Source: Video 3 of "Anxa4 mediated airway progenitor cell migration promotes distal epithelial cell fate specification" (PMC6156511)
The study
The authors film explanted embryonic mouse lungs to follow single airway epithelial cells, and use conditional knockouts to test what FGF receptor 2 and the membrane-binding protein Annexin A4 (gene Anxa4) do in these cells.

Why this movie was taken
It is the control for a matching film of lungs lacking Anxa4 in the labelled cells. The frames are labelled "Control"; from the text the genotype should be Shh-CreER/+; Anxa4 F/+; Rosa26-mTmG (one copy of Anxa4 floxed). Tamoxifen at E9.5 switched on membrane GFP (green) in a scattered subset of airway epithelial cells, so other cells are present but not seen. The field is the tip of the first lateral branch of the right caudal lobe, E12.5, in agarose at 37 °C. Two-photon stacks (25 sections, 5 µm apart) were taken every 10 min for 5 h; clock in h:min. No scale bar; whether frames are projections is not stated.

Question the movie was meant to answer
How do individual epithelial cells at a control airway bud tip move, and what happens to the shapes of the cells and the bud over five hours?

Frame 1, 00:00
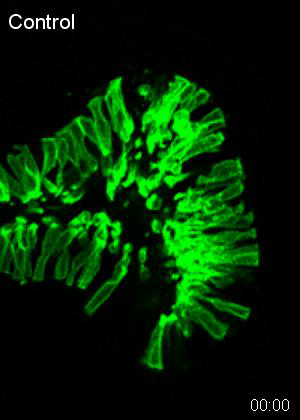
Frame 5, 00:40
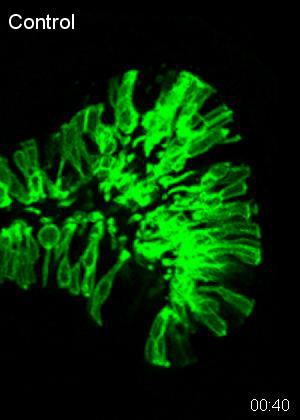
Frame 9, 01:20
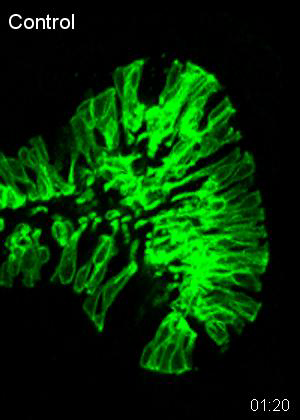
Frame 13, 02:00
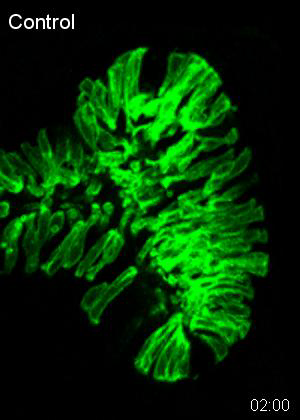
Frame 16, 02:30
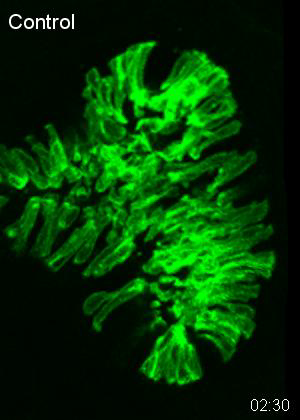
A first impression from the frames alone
A cap cell rounds and divides near the basal face without visibly moving to the lumen. At 00:00 a broad cell has its bulk at the basal side. At 00:10 a sphere occupies nearly the same place, at 00:20 it is two touching spheres, and by 00:40 daughters are elongating. Pseudostratified epithelia normally bring nuclei to the apical side before mitosis. The notes explained the position by curvature out of plane, but neighbouring cells here are cut along much of their length, which makes a steep tilt less obvious. The two daughters are separated mainly along the sheet with some obliqueness. Tip cells that divide without reaching the lumen could insert cells on the outer, faster-expanding side of the cap.

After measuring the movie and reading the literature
Lung bud cell moves inward before dividing
One labelled cell at the tip of an embryonic mouse airway rounds up and divides in two, but it first pulls away from the outer face to the inner end of its visible outline, so this film does not support division at the outer face, and cannot show whether the cell reached the lumen.

The test this claim needs, the distance from the dividing cell to the lumen in three dimensions, cannot be run on this movie. Everything below rests on one cell and one division.

The division is real. At 00:00 a broad labelled cell sits at the outer face of the cap; at 00:10 there is one sharp sphere, at 00:20 two touching spheres, and from 00:30 two elongating daughters, one again near the outer face by 00:40-00:50.

The claimed position does not hold. The bulk of the cell starts about 17 px from the outer face, while the sphere is centred 34 px deep and its nearest edge is 23 px from that face; an outline measure gives 16 then 31 px. At about 0.65 um per pixel, estimated by eye from Fig. 3, the body moved about 10 um inward in one interval. The mother's visible outline ends 49 px in and the sphere reaches 45 px, so it lies at the inner end of what can be seen of her. This fits the usual premitotic movement of a pseudostratified cell. The daughters are not mainly separated along the sheet: in projection their axis is about 36 degrees from the mother's axis and 54 degrees from the sheet.

Whether the cell reached the lumen is untested, and some measurements speak against it. All four other cells profiled are longer, about 56-70 px, so the mother's true inner end may be hidden and the sphere may stop 7-16 um short. Her inner end is brighter than mid-body, but less so than a clear lumen end. Her outer end lies on the local outline, which argues against a steep tilt if frames are projections. In the same movie one stalk cell cut along its length does round at the lumen end. Three rounded cells in two other movies also look short of the lumen, but none was verified as a division with a known lumen position.

The source passages I read do not discuss division position. Its pH3 sections show mostly luminal mitoses, and in E12.5 mouse lung tube the largest, roundest nuclei are apical (PMC8570695). Sub-apical mitosis under crowding or folding is known in the fly wing disc (PMC7342018).

Verdict: a genuine division wrongly placed near the outer face. I put about 60% on ordinary mitosis at or near the apical end and about 32% on a mid-depth one; outward cell insertion by tip divisions is a mechanism this movie does not test.

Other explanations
1) True sub-apical (mid-depth) mitosis in the curved, crowded cap, about 0.32. For: with full cells of about 56-70 px the sphere's inner edge stops roughly 11-25 px (about 7-16 um) short; outer end on the outline argues against tilt; oblique projected axis; 3 unverified look-alikes in 2 other movies; sub-apical mitotic nuclei are documented in dense or folded fly wing discs (PMC7342018). Against: no lumen is visible beside the cell; the mother's visible outline ends where the sphere ends; no z information.

2) Mitosis near the basal face, as first claimed, about 0.03. Against: near edge of the sphere is 23 px from the outer face and the body moved inward.

3) The sphere is a different cell that came into view from another section, about 0.05. Against: most of the broad body disappears exactly when the sphere appears and the daughters refill that space. Not excludable at 10 min intervals; if true, the inward shift is not a movement.

Apoptotic rounding is not supported: two similar daughters form and elongate.

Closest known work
Nearest: PMC8570695 (opened at keyword passages). Same tissue and stage (E12.5 mouse lung, 3D); states that mitosis in pseudostratified epithelia is apical and finds the largest, most spherical nuclei at the apical side. Differs: nuclear data are from a tube segment, and the passages read describe no single division at mid-depth. Left as new: nothing shown; only the untested possibility of a sub-apical division in a curved lung cap.

PMC7342018 (opened at keyword passages): fly wing disc; density and fold geometry shift mitotic nuclei from the apical surface; Rok/Dia loss gives sub-apical divisions. Closest to rival 1; differs in organism and in having depth data.

PMC8652271 (opened at keyword passages): mouse cochlear duct; mitosis is luminal and nuclei stall luminally after division in curved regions. Curvature alters nuclear movement, but not by basal division.

PMC12324399 (abstract only): intestinal organoids; mitotic rounding diminishes basal volume and daughters reinsert basally, resembling the retraction and return here.

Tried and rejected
Automatic ring detection: first run returned no output; second gave 1,162-4,758 candidates per movie, mostly false, so no mitosis count was possible and 13 candidates were inspected by eye. Local structure-tensor axes had low coherence (0.28-0.45). The cap circle fit (R about 298 px) is poor because the cap is flat; the mother's own axis was used. Tip against stalk depth was not tested: one measured division in each. Distance to the lumen in 3D could not be tested. All ten literature searches returned no paper on non-apical mitosis in the lung bud; they cover titles and abstracts of open papers only.

